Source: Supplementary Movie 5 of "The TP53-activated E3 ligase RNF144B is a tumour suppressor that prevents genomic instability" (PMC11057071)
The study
The authors reduce or remove RNF144B or p53 in oncogene-expressing mouse and human cells and compare them with controls for growth, DNA content, DNA damage, cell division and drug response.

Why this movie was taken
It belongs to a live-imaging set comparing dividing control, RNF144B-knockdown and Trp53-knockdown cells. This one shows mouse embryonic fibroblasts expressing E1A and HRas G12V, with an shRNA against Trp53 (shTRP53); the related figure names line MEF 1.01, but the movie caption does not name the line. Cells were held in G2 with 15 µM RO-3306 for 18 h, then released by changing the medium just before imaging. Single panel, greyscale: siR-Hoechst labels DNA (bright). Leica STELLARIS confocal, 37 °C, 5% CO2. The methods give one image every 4 min; the file has 54 frames. No clock or scale bar is visible in the first and last frames.

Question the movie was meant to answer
How do the DNA and nuclei of Trp53-knockdown cells behave over time after release from the G2 block?

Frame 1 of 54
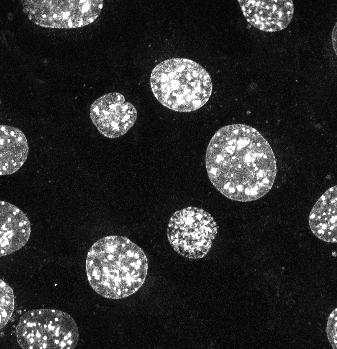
These transformed mouse fibroblasts are poised between G2 and mitosis, with nearly all their DNA still inside intact, rounded interphase nuclei. siR-Hoechst favours AT-rich DNA, so it picks out the chromocentres, the clustered pericentromeric satellite repeats typical of mouse cells, against paler euchromatin. E1A disables Rb-family proteins and HRas G12V supplies constant growth signalling; p53, the usual brake on damaged or tetraploid cells carrying such oncogenes, has been knocked down. RO-3306 inhibits CDK1, so cells can finish replication but cannot enter mitosis. Once it is washed out, cyclin B–CDK1 should reactivate, driving chromosome condensation, envelope breakdown and, if the spindle works, segregation. The experiment asks whether cells lacking p53 complete this sequence cleanly.

No metaphase plate or anaphase is visible, as expected from a block just lifted. One small nucleus near the centre already differs: its chromatin is a dense, even granular mesh with less distinct chromocentres, so it is probably starting prophase condensation. The other nuclei vary widely in size, and one small nucleus is notched. The large ones may carry extra genomes, but cell spreading and growth during 18 h of arrest could also enlarge them; a single image cannot establish ploidy, or show that every cell was in G2.

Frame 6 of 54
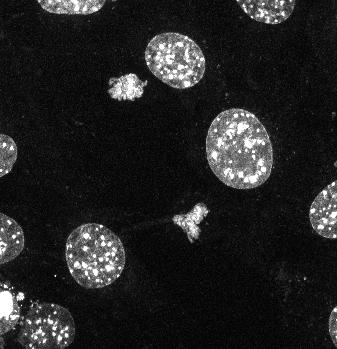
CDK1 is active again in at least two cells, which have entered mitosis within about 20 minutes of the first image. The cell with granular chromatin, called probable prophase earlier, lost its rounded nuclear outline within one 4-minute interval, consistent with envelope breakdown. Its chromosomes then settled into a three-armed plate that has persisted for the last three images. This shape suggests a tripolar spindle, with chromosomes aligned between three pairs of poles, though neither spindle nor centrosomes are labelled. Extra centrosomes, or centrioles separating during the long G2 hold, could produce it. p53 loss could help such cells survive, and it may also contribute to the defect: in tetraploid mouse embryonic fibroblasts, losing p53 weakens the clustering of extra centrosomes and raises multipolar mitosis (PMC3208627). Whether this cell was tetraploid is unknown.

The notched nucleus was also close to mitosis: it condensed more slowly and is now a compact prometaphase mass with projecting chromosome arms. The larger nuclei remain in interphase, so release is not synchronous. Near the edge, an intensely stained mass with small fragments has appeared, possibly a dying cell.

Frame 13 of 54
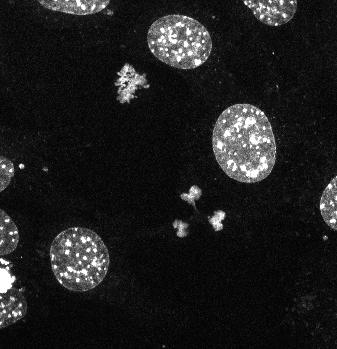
The cell with the three-armed plate has gone through a tripolar anaphase, which strongly supports the tripolar spindle proposed earlier. Its plate held its shape for about another 16 minutes, broadened and became paler within the next 4 minutes, and 4 minutes later had separated into three chromatin masses, which have since moved apart and compacted. Broadening of all three arms together, about 36 to 40 minutes after envelope breakdown, suggests that the spindle checkpoint was satisfied: APC/C–Cdc20 would have released separase to cut cohesin, since the checkpoint senses unattached kinetochores rather than the number of poles. Two sister sets shared among three poles almost inevitably give aneuploid daughters. Small chromatin pieces lagged between the masses as they parted, and one mass now trails a thin strand toward the centre, probably a lagging chromatid or unresolved bridge. Whether three cells form depends on cytokinesis, which a DNA label cannot show.

The second mitotic cell has stayed in prometaphase for these 28 minutes. Its chromosomes have spread into a wider, irregular mass with protruding arms, without a clear plate, so its checkpoint is probably still active. The large nuclei remain in interphase.

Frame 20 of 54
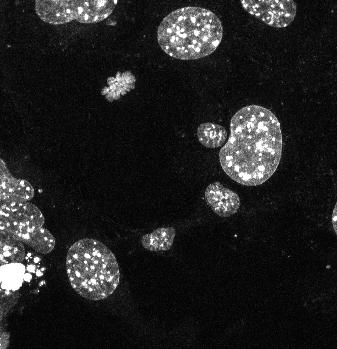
The tripolar division has ended in three separate interphase-like nuclei, so its segregation error is now fixed in the daughters. Within about 16 minutes the three masses rounded up, swelled and regained distinct chromocentres, as expected when CDK1 activity falls, phosphatases reverse condensation and envelopes re-form. One daughter nucleus became about 40% larger in area than each sister, which fits an unequal share of chromosomes, although spreading could add to it. The chromatin strand vanished within one 4-minute interval and no micronucleus is visible, so it was probably reeled in or resolved. The nuclei moved well apart, which fits cytokinesis and respreading, though some could still share cytoplasm. One now abuts a large interphase nucleus that has become deeply indented there, probably because the daughter cell is pressing on its neighbour.

The second mitotic cell has drawn its chromosomes into a tighter, short, knobbly bar. This may be late congression, but after about 70 minutes in mitosis there is no anaphase, consistent with continued checkpoint signalling. The intensely stained cell has shed round DNA-containing bodies, supporting apoptosis, while lobed nuclei crowd in beside it.

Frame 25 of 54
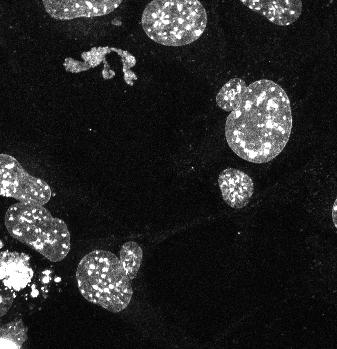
The second mitotic cell has finally entered anaphase, and it is also segregating its chromosomes abnormally. Its chromosomes had lain in a short, plate-like bar until the bar broadened, about 80 minutes after envelope breakdown; within the next 4 minutes it parted into two unequal masses joined by chromatin. Four minutes later the chromatin formed several lobes strung along a continuous band, with a small lobe hanging between the larger ones. So checkpoint arrest probably ended, with separase cutting cohesin. The lobes suggest a multipolar spindle, while the links could be merotelically attached, lagging chromosomes or still-entangled sister DNA. The bar was too compact to reveal its poles, so their number is uncertain.

Two daughter nuclei of the tripolar division now press into large interphase nuclei. The dent in one large nucleus has shifted with its small neighbour, supporting mechanical indentation. A faint line runs between two daughters, but a similar line already led from the mitotic cell toward its large neighbour before anaphase, so it is more likely a thin cytoplasmic process than DNA left by the division. The intensely stained mass near the edge is paler and now shows granular chromatin, either from the dying cell breaking up or from a nucleus lying beneath it.

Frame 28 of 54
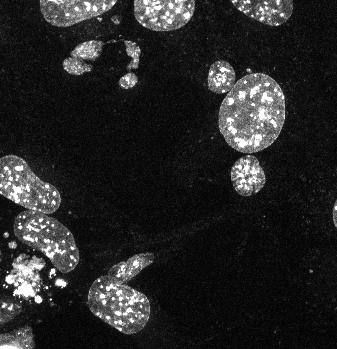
The second dividing cell is leaving mitosis with its chromatin in several unequal pieces that are still connected. Within 4 minutes of the previous image its continuous band thinned to a fine thread, which has lasted about 8 minutes since. The chromatin now forms two lobes on one side of the thread, and a crescent with a small round body on the other. The hanging lobe is no longer separate, and probably merged with a neighbour. Smoother outlines suggest envelopes are re-forming around each group, so separate lobes may become lobed nuclei or micronuclei. The thread is probably a chromatin bridge under tension, from entangled sisters or a dicentric chromosome, and could hinder abscission. The dye itself is a possible contributor: in human cell lines, siR-Hoechst under imaging light entangles chromosomes and causes severe anaphase bridges (PMC10509460).

Both large nuclei dented by tripolar daughters have rounded up as those neighbours shifted, so the dents were largely elastic and mechanical. One daughter nucleus has stretched lengthwise, probably as its cell spreads or migrates. The intensely stained mass near the edge has faded further, leaving granular chromatin, bright fragments and round bodies. This fits continuing fragmentation, but a bright body drifting away or out of focus from an underlying nucleus would look similar.

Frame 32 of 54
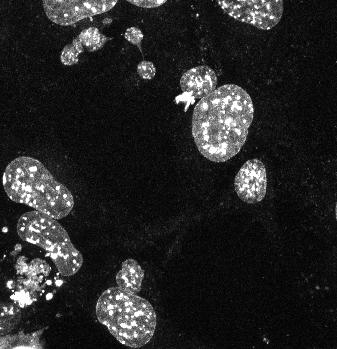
The second dividing cell has left mitosis with its genome split among several small nuclei, only partly separated. The crescent rounded up within 4 minutes, and its link to the small round body drew out into a fine thread that persists, so a second chromatin bridge now joins two small nuclei. The first thread lasted about 8 minutes more, then vanished within one 4-minute interval, leaving a pointed tip on the paired lobes; it probably snapped or retracted, though it may have thinned below detection. Reappearing chromocentres and smooth rims fit decondensation and envelope re-formation around each piece, fixing the unequal segregation.

A very dense chromatin mass with arm-like projections appeared beside one large nucleus, then lay beside a tripolar daughter 4 minutes later. No nearby nucleus disappeared, and the shift is too fast for fibroblast crawling, so it is probably a loosely attached mitotic or dying cell drifting in. The neighbouring large nucleus narrowed and became notched, while the stretched daughter nucleus shortened, probably as cytoskeletal forces changed.

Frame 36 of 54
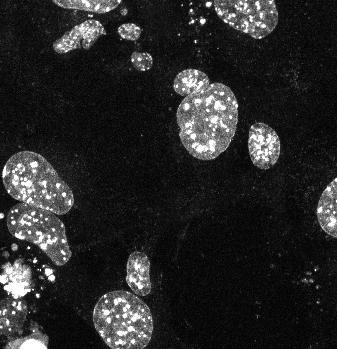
The second dividing cell's products are settling into interphase as several small nuclei, but two of them remain joined. Their bridge faded over about 12 minutes and is now a faint, beaded line, so this chromatin is thinning or stretching rather than clearly cut, and abscission remains unproven. These two small nuclei changed from round to oval, while the paired lobes drew out into one elongated, cleft body. Probably the cytoplasm is respreading and pulling on soft, newly formed nuclei. The lobes remain joined, so this genome portion seems to be staying in one misshapen nucleus.

The dense mass crossed more than a large nucleus's length in each of two 4-minute intervals, then left view. It kept arm-like projections, but it covered less than half the area of either mitotic chromosome mass followed here and stained far more strongly. Compacted chromatin from a detached dying or dead cell therefore fits better than an intact mitotic cell. The tripolar daughters remain in interphase: one moved up alongside a large nucleus, another elongated and slipped partly off its neighbour, which rounded out. Both fit continued migration and elastic nuclear indentation.

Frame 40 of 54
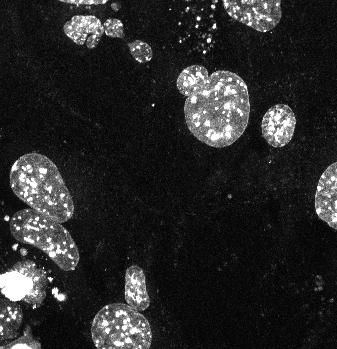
The second dividing cell's products are drawing back together, so its cytokinesis may have stalled or reversed. The elongated, cleft nucleus pinched into two lobes, then folded within 4 minutes into a compact, multilobed body. The nearer small nucleus has closed the gap and now abuts it. Both small nuclei have grown pointed tips facing each other, with faint signal between, so the thin bridge between them has probably persisted and is under tension. A shared cytoplasm would explain the regrouping, but contraction of separate, adjoining cells could too; without a membrane marker this remains open.

The tripolar daughters stay in interphase. One has rounded up, while another again notches its large neighbour, fitting elastic indentation. The dying cell's region now holds a compact, saturated mass beside granular chromatin, perhaps further condensation, or a dead body lying over a separate nucleus. No large nucleus has entered mitosis after about 156 minutes, so some may have been outside G2 or are held by a p53-independent block. The dye could add to such a block: in cultured human cells, siR-Hoechst below 1 µM causes DNA damage responses and delays mitotic entry (PMC5962532).

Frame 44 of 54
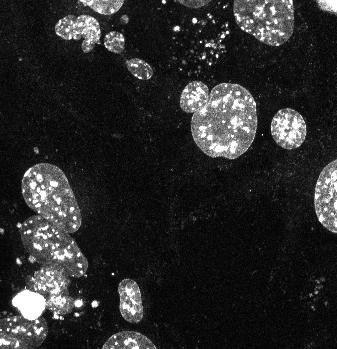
The second dividing cell's products are spreading again rather than fusing, which weakens my earlier suggestion of regrouping. The compact multilobed nucleus opened over about 16 minutes into a hook with a hanging lobe, and the adjacent small nucleus rounded and pulled away. So that contact was probably transient, although shared cytoplasm remains possible. The farther small nucleus narrowed and kept a tip pointing at its sibling, suggesting that residual chromatin or cytoplasm still tethers them.

The tripolar daughters remain in interphase. One separated from its large neighbour, while another overlaps its neighbour less, consistent with continued migration. The dying cell's saturated mass compacted into a smoother body, while the granular chromatin beside it moved against a large nucleus and became two-lobed.

Scattered bright puncta beside a large nucleus near the edge, only a few about 40 minutes ago, have multiplied and spread. They are probably dye-loaded lysosomes or engulfed DNA debris building up in that cell's cytoplasm. None of the large nuclei still in view has condensed by about 172 minutes, so the lasting interphase state persists.

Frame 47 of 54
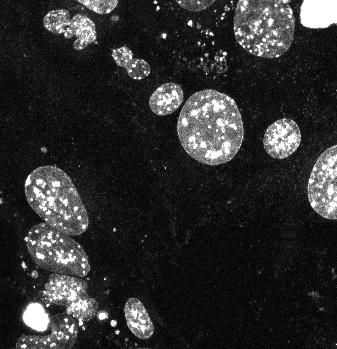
The second dividing cell's two small nuclei have been drawn together, which revives the possibility that they share cytoplasm after failed cytokinesis. Most of the gap closed within 4 minutes, with tips pointing toward each other, and the nuclei have stayed in contact for the last two images. A constriction still separates them, so they have not visibly fused. The nearer one has also become angular, with a point facing a small tip on the multilobed nucleus, which is pinching into lobes again. Probably residual chromatin or cytoplasmic links transmit cytoskeletal pull between all three, although contraction of separate cells remains possible.

The tripolar daughter released its large neighbour within the last 4 minutes, and that nucleus immediately rounded out, further supporting elastic indentation. Another large nucleus now curves around the dying cell's compact, saturated mass, probably deformed by it. A second saturated mass is entering from the edge, perhaps another dead or mitotic cell. The large nuclei still show no condensation at about 184 minutes.

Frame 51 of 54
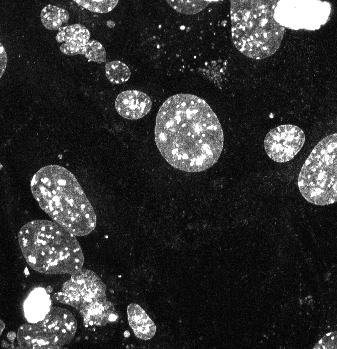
The second dividing cell's products are regrouping as a chain, again without visible nuclear fusion. The two small nuclei stayed in contact for about 8 minutes, then separated within one 4-minute interval as the nearer one moved up against the multilobed nucleus. That nucleus had been pointing a tip at it, and afterwards the small nuclei kept opposing tips with a faint link between them. The farther nucleus then shifted the same way and rounded up. Pull through residual chromatin bridges, possibly within shared cytoplasm, could draw the nearer nucleus in. The farther nucleus is weaker evidence, because a tripolar daughter and its large former neighbour moved in the same direction by similar distances, as in collective migration; cytokinesis failure remains unproven. One lobe of the multilobed nucleus has also narrowed to a slender contact, so nuclear partitioning is still changing.

The large nucleus curved around the dying cell's compact mass filled out as they shifted, again supporting elastic deformation. The second saturated mass now overlaps another large nucleus; its irregular outline is ambiguous, but it stains far more strongly than either mitotic cell followed here and as strongly as the dying cell's mass, which favours death. The tripolar daughters and the large nuclei remain in interphase at about 200 minutes.

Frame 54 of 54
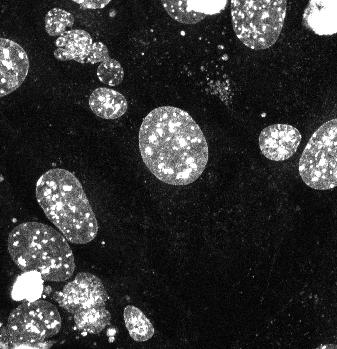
The second dividing cell's products have closed into an unbroken chain without visible nuclear fusion, so the genome from that mitosis stays split into unequal nuclear compartments. Over the last 12 minutes its farther small nucleus drew up against the nearer one. Residual links may contribute, but the tripolar daughter has also moved farther from its large neighbour and up against the chain's end. Because that nucleus came from another mitosis, crowding or cell migration can bring nuclei together, so regrouping remains weak evidence for shared cytoplasm.

The granular chromatin beside the dying cell's saturated mass has stayed a coherent two-lobed body, so it is probably a living, misshapen nucleus rather than that cell's debris.

The large nuclei still show no condensation at about 212 minutes. Both divisions followed here were abnormal, and their daughters persist in interphase; p53 loss may permit that survival, but without controls this movie cannot show that it caused the errors.

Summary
RO-3306 washout lets CDK1 reactivate, so G2 cells can condense chromosomes, break down the envelope and attach chromosomes until the checkpoint releases anaphase. Two cells visibly did this, both within about 8 min of the first image. The first formed a three-armed plate that held to 36 min, broadened by 40 min and was three masses by 44 min, strongly suggesting a tripolar spindle. By 76 min it had left three interphase-like nuclei of unequal size, which enlarged and persisted to 212 min. The second stayed about 80 min in mitosis, reaching only a short, plate-like bar, probably held by checkpoint signalling, and parted in anaphase between 88 and 92 min. Its chromatin formed unequal lobes joined by bridges, and by 124 min these were decondensing into small nuclei and a joined, lobed body. These pieces repeatedly separated and regrouped without visible fusion, ending as a chain. The large nuclei seen stayed in interphase while in view, migrating and deforming; one kept a small, dim DNA body beside it from about 24 min, perhaps a micronucleus from an earlier error. Intensely stained compact masses fit cell death.

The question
After release, some Trp53-knockdown cells entered mitosis and both divisions followed were abnormal: one three-way segregation (frames 6, 13 and 20) and one delayed, unequal segregation with chromatin bridges (frames 20, 25, 28 and 32). Their products re-formed interphase nuclei, some misshapen, and were still present at frame 54, while the large nuclei did not visibly divide. Two other Trp53-knockdown movies of this set show two-way anaphases with a bridge or lagging chromatin, roughly 35–40 min after envelope breakdown, so three-way division is not the rule and the second cell here was slow. The movie answers the question partly. It shows nuclear behaviour clearly, but for two divisions over 3.5 h, without ploidy, spindle or membrane labels. It cannot show that p53 loss caused the errors. p53 loss does raise multipolar mitosis in tetraploid mouse fibroblasts (PMC3208627), but transformation and RO-3306 arrest could contribute, and siR-Hoechst with imaging light causes anaphase bridges in human cells (PMC10509460). Control cells imaged identically, plus the RNF144B-knockdown movies, are needed for comparison.

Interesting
First, the second cell's small nuclei pointed tips at each other and moved together after their visible bridge had faded to a faint line (frames 36–54). Thin chromatin or shared cytoplasm may tether them. Confidence is low to moderate, because an unrelated tripolar daughter and its large neighbour moved the same way late on. Membrane and H2B reporters, BAF or LAP2 staining for ultrafine links, and cytoplasmic photobleaching would test this.

Second, large nuclei failed to enter mitosis for up to 212 min after the first image. They may have been outside G2, or tetraploid or damaged and held by a p53-independent checkpoint; siR-Hoechst itself can delay mitotic entry (PMC5962532). The absence is clear for nuclei in view; the cause is unknown. FUCCI, DNA content, γH2AX and cyclin B1 measurements, lower dye, and WEE1 or CHK1 inhibition would separate these.

Third, large nuclei dented beside small daughters and rounded out within minutes once these moved away (frames 20, 25, 28 and 47). Soft, elastic nuclei are likely; I am fairly confident of the mechanical reading. Lamin A/C manipulation, actomyosin inhibition and micropipette tests could check it.

